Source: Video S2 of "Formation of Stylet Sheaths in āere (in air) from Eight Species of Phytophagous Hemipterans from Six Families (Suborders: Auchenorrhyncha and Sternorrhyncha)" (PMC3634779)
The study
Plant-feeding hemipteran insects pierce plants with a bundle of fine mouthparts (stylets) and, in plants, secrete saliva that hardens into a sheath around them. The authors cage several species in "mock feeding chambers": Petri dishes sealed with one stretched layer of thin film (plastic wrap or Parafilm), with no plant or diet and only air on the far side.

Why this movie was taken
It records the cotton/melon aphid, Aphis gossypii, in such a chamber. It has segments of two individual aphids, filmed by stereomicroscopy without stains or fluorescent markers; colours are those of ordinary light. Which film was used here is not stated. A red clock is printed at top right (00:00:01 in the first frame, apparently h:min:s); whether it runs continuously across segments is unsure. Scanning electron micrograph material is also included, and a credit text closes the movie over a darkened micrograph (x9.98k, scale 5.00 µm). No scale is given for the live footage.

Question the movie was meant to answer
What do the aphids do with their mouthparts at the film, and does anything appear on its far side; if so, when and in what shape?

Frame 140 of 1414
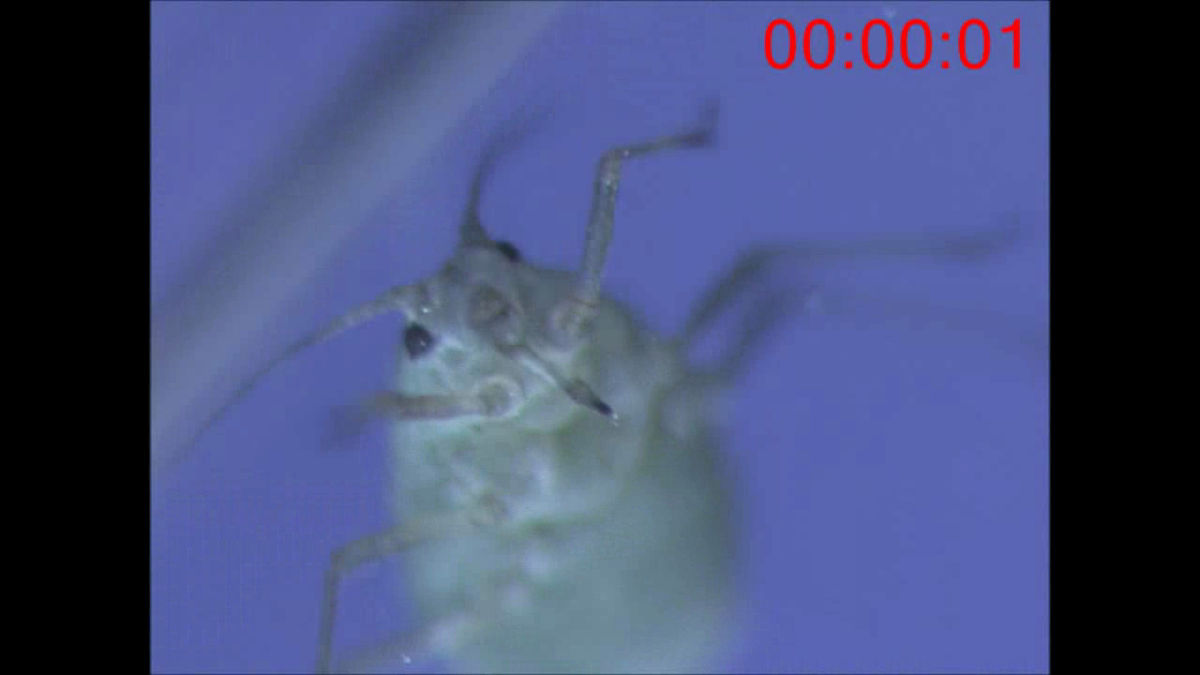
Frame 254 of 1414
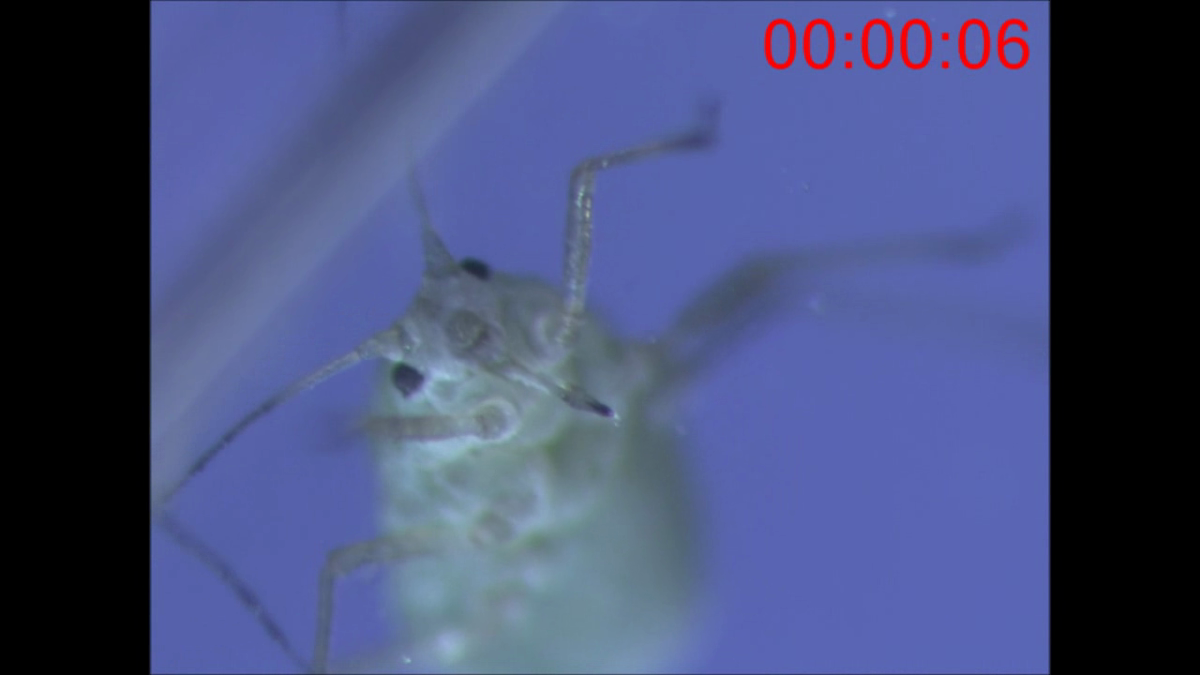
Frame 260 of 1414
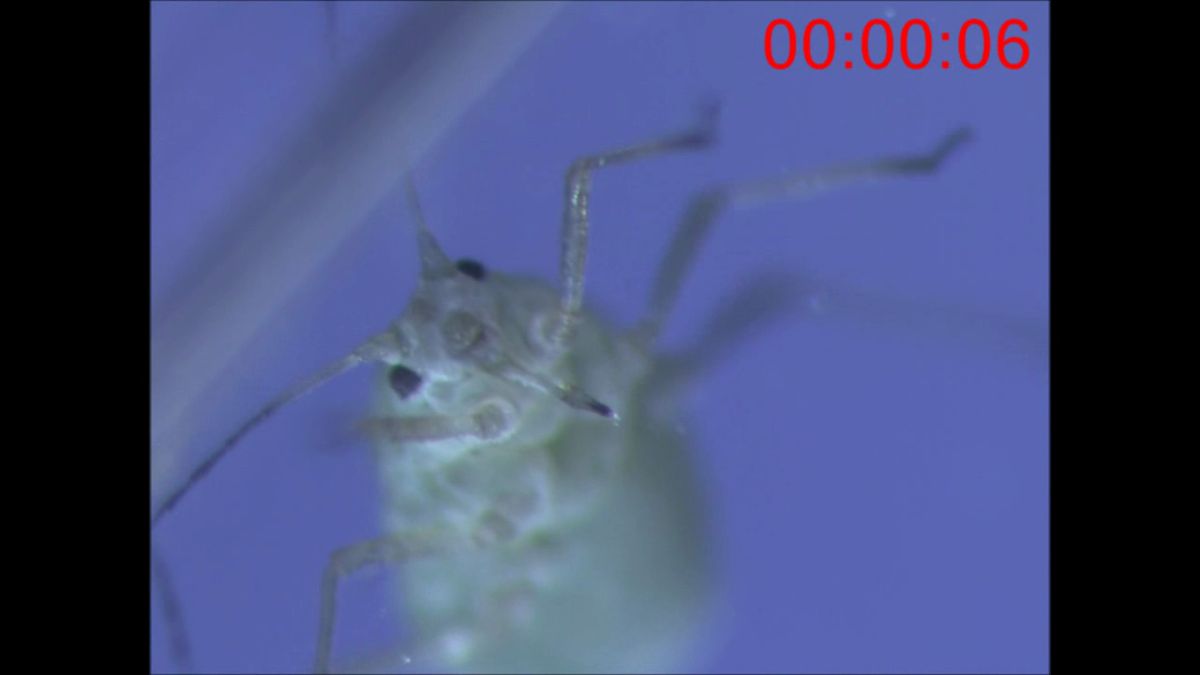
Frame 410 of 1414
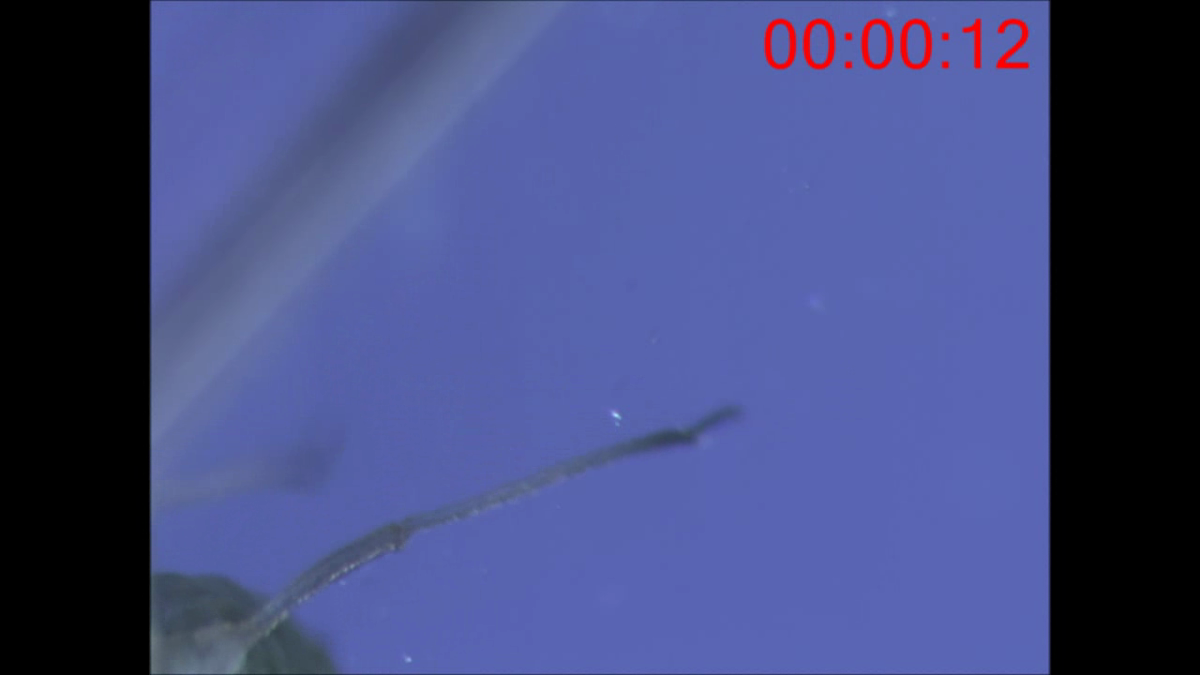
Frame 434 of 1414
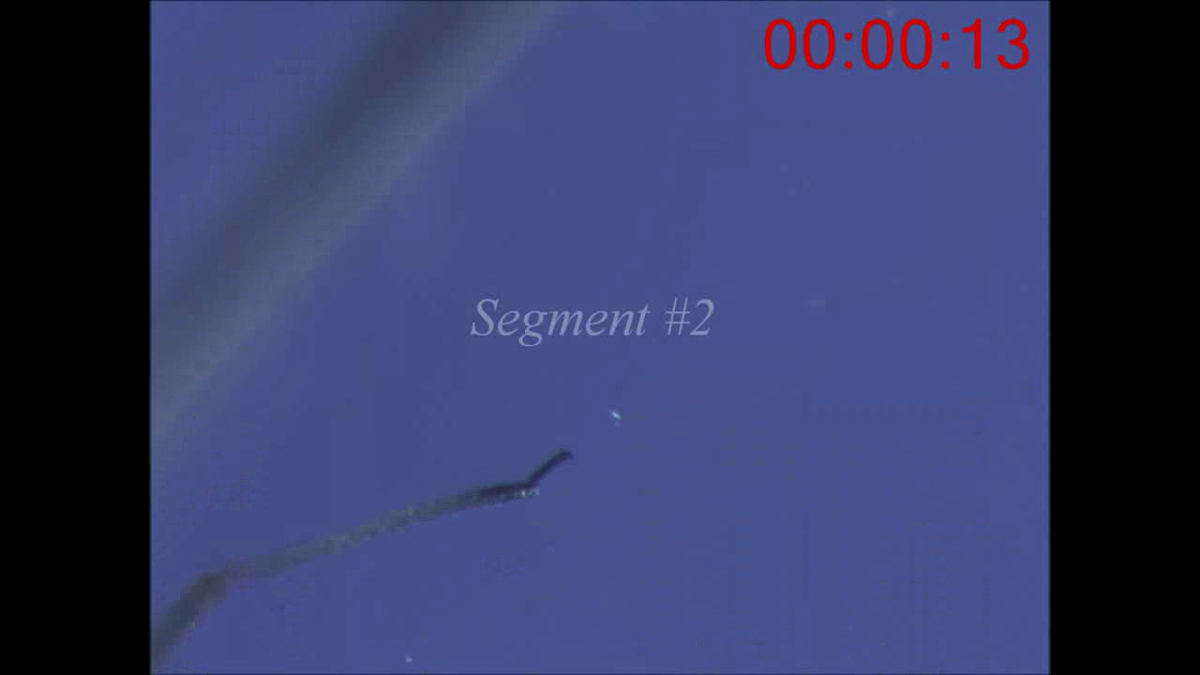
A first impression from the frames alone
The labium appears to lengthen before the tip leaves the film. By eye on the contact sheets, the distance from the clypeal patch to the labial tip is steady in frames 140-241. It then looks about a tenth longer by frame 254 and more so by frame 275, with the tip still planted, and it is similar in frame 309 after release. The aphid labium is known to shorten or telescope as the stylets advance, so re-extension around a fixed tip could be an indirect sign of stylet retraction. Its timing overlaps the brightening of the point at about 6 s. A change of head tilt, and so of foreshortening, could look the same.

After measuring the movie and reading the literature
Aphid's beak looks longer before letting go
In one aphid the upper part of the beak became about 14% longer in the picture in the second or two before the tip left the film, but one camera view cannot tell whether the beak truly lengthened or only tilted, and the feeding needles were never seen.

Aphids feed with stylets running in a jointed beak, the labium. The beak must shorten or fold as the stylets go in and recover as they come out. The first reader noticed aphid 1's beak seeming to lengthen before its tip left the film, and suggested stylet retraction.

The decisive tests are missing or unfavourable. There is no side view, depth or visible stylet. The reader's own criterion, constant head distances, fails: as the beak lengthens the head turns, eye-to-eye grows 3-4%, one eye-to-clypeus distance grows by up to 10% and the other shrinks by up to 3%.

The lengthening in the picture is nevertheless real, in the one release event (of two in the movie) where the labium could be tracked. Until frame 238 distances vary by about 1% or less. Clypeus-to-tip then rises 1.8% in frames 250-262, 5.5% in 265-274 and 9.5% from 277, later than the reader judged. Nearly all of it is in the proximal labium, +14%; the apical segment changes by under 4%. The tip stays planted until release between 301 and 304.

Does the beak lengthen, or only tilt? After release the projected beak is longer again, so it was probably tilted while planted, and a modest tilt change would give the same 14%. Against tilt alone, the head distance lying along the beak is almost unchanged while the proximal labium is already 6-9% longer, and the apical segment barely changes. I first thought uneven stretching of surface texture favoured a beak paying out from its base. Repeating this with other patch sizes and with each half of the strip gave conflicting profiles, one half close to uniform stretch. I no longer lean on it.

The glint brightens from about frame 241, before most of the lengthening, and stays bright after the aphid leaves, so it does not independently show retraction.

In aphid 2 the eye-to-tip distance rises about 3% just before release, but this is not labial length and has no head control. Four other movies show no measurable labium through release.

The source paper passages and figures I opened do not treat labial length. Telescoping of basal segments is already described in long-beaked aphids (PMC4552766; also). What remains is one projected-length curve from one short-beaked aphid, with tilt slightly the likelier main cause. Side-view filming would decide.

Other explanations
1. Change of tilt or foreshortening (about 0.55 as main cause). For: head rotates 10-16 degrees and head distances change up to 10%; longer projection after release; by simple geometry, a proximal tilt falling from about 33 to 16 degrees reproduces the change; lower-strip texture close to a uniform stretch. Against: apical segment changes only about 3% before release, so the tilt change would have to be in the proximal part alone (a hinge at the joint or base); clypeus-head apex does not follow the same time course; left-eye sharpness, a weak depth cue, rises 8.3 to 10.8 by 262 but is back at 8.4 by 286 while length stays high.
2. Landmark sliding at the head apex (about 0.05 as sole cause). Against: clypeus-to-tip, without that landmark, also rises 9.5%.
3. Zoom, refocus or drift (<0.01). Against: film glint stays within about 1-2 px to frame 295 and distances change in opposite directions.
4. Glint brightening as independent proof of retraction (about 0.15). Against: it starts about 241, before most lengthening, and persists after departure; uncovering, changed reflection or saliva would do.

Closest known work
Nearest, opened (passages): PMC4552766. In Stomaphis aphids segment II is drawn into an inverting segment I at the start of feeding, while distal segments keep shape and length. Same: change confined to the proximal labium. Differs: giant bark-feeding labium, shortening at feeding rather than lengthening before release, stages from separate images and sections.
Opened (passages): PMC12842467. Sleeve-like first segment in some aphids; labium said to telescope or fold during insertion; Cinara telescopes. Differs: morphology of nine other species, contrasts shorter-beaked Aphis fabae and Myzus; no filming of withdrawal.
Not opened: PMC7469201 (elbow-like labial bend in a bug, relevant to the hinge rival); PMC3462764 (aphid gel saliva on Parafilm).
Left as new: only a frame-by-frame projected-length curve before release in one short-beaked aphid, cause undecided.

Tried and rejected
- First tracking run gave no output; repeated with fewer angles.
- Uneven texture stretch as decisive evidence: rejected after varying patch size and splitting the strip, because the two halves disagree.
- Post-release joint tracking: in 325-328 the joint template jumps (apical segment 36-40 px), so those joint lengths were dropped. My earlier by-eye figure of 45 to 60 px for the apical segment is not directly supported: tracked value is 55-57 px with hand-placed, different anchor points.
- Sharpness as depth cue: transient and mixed.
- Aphid 2 head templates after frame 613: match 0.6-0.7, not used; dark-eye centroid used instead. Its apical segment is 49-52 px planted and 56.6 px at 655, which favours foreshortening while planted.
- Sheath length compared with extension: no scale in live footage, so not a test.
- Other movies: labium short, end-on, hidden, or release not seen.

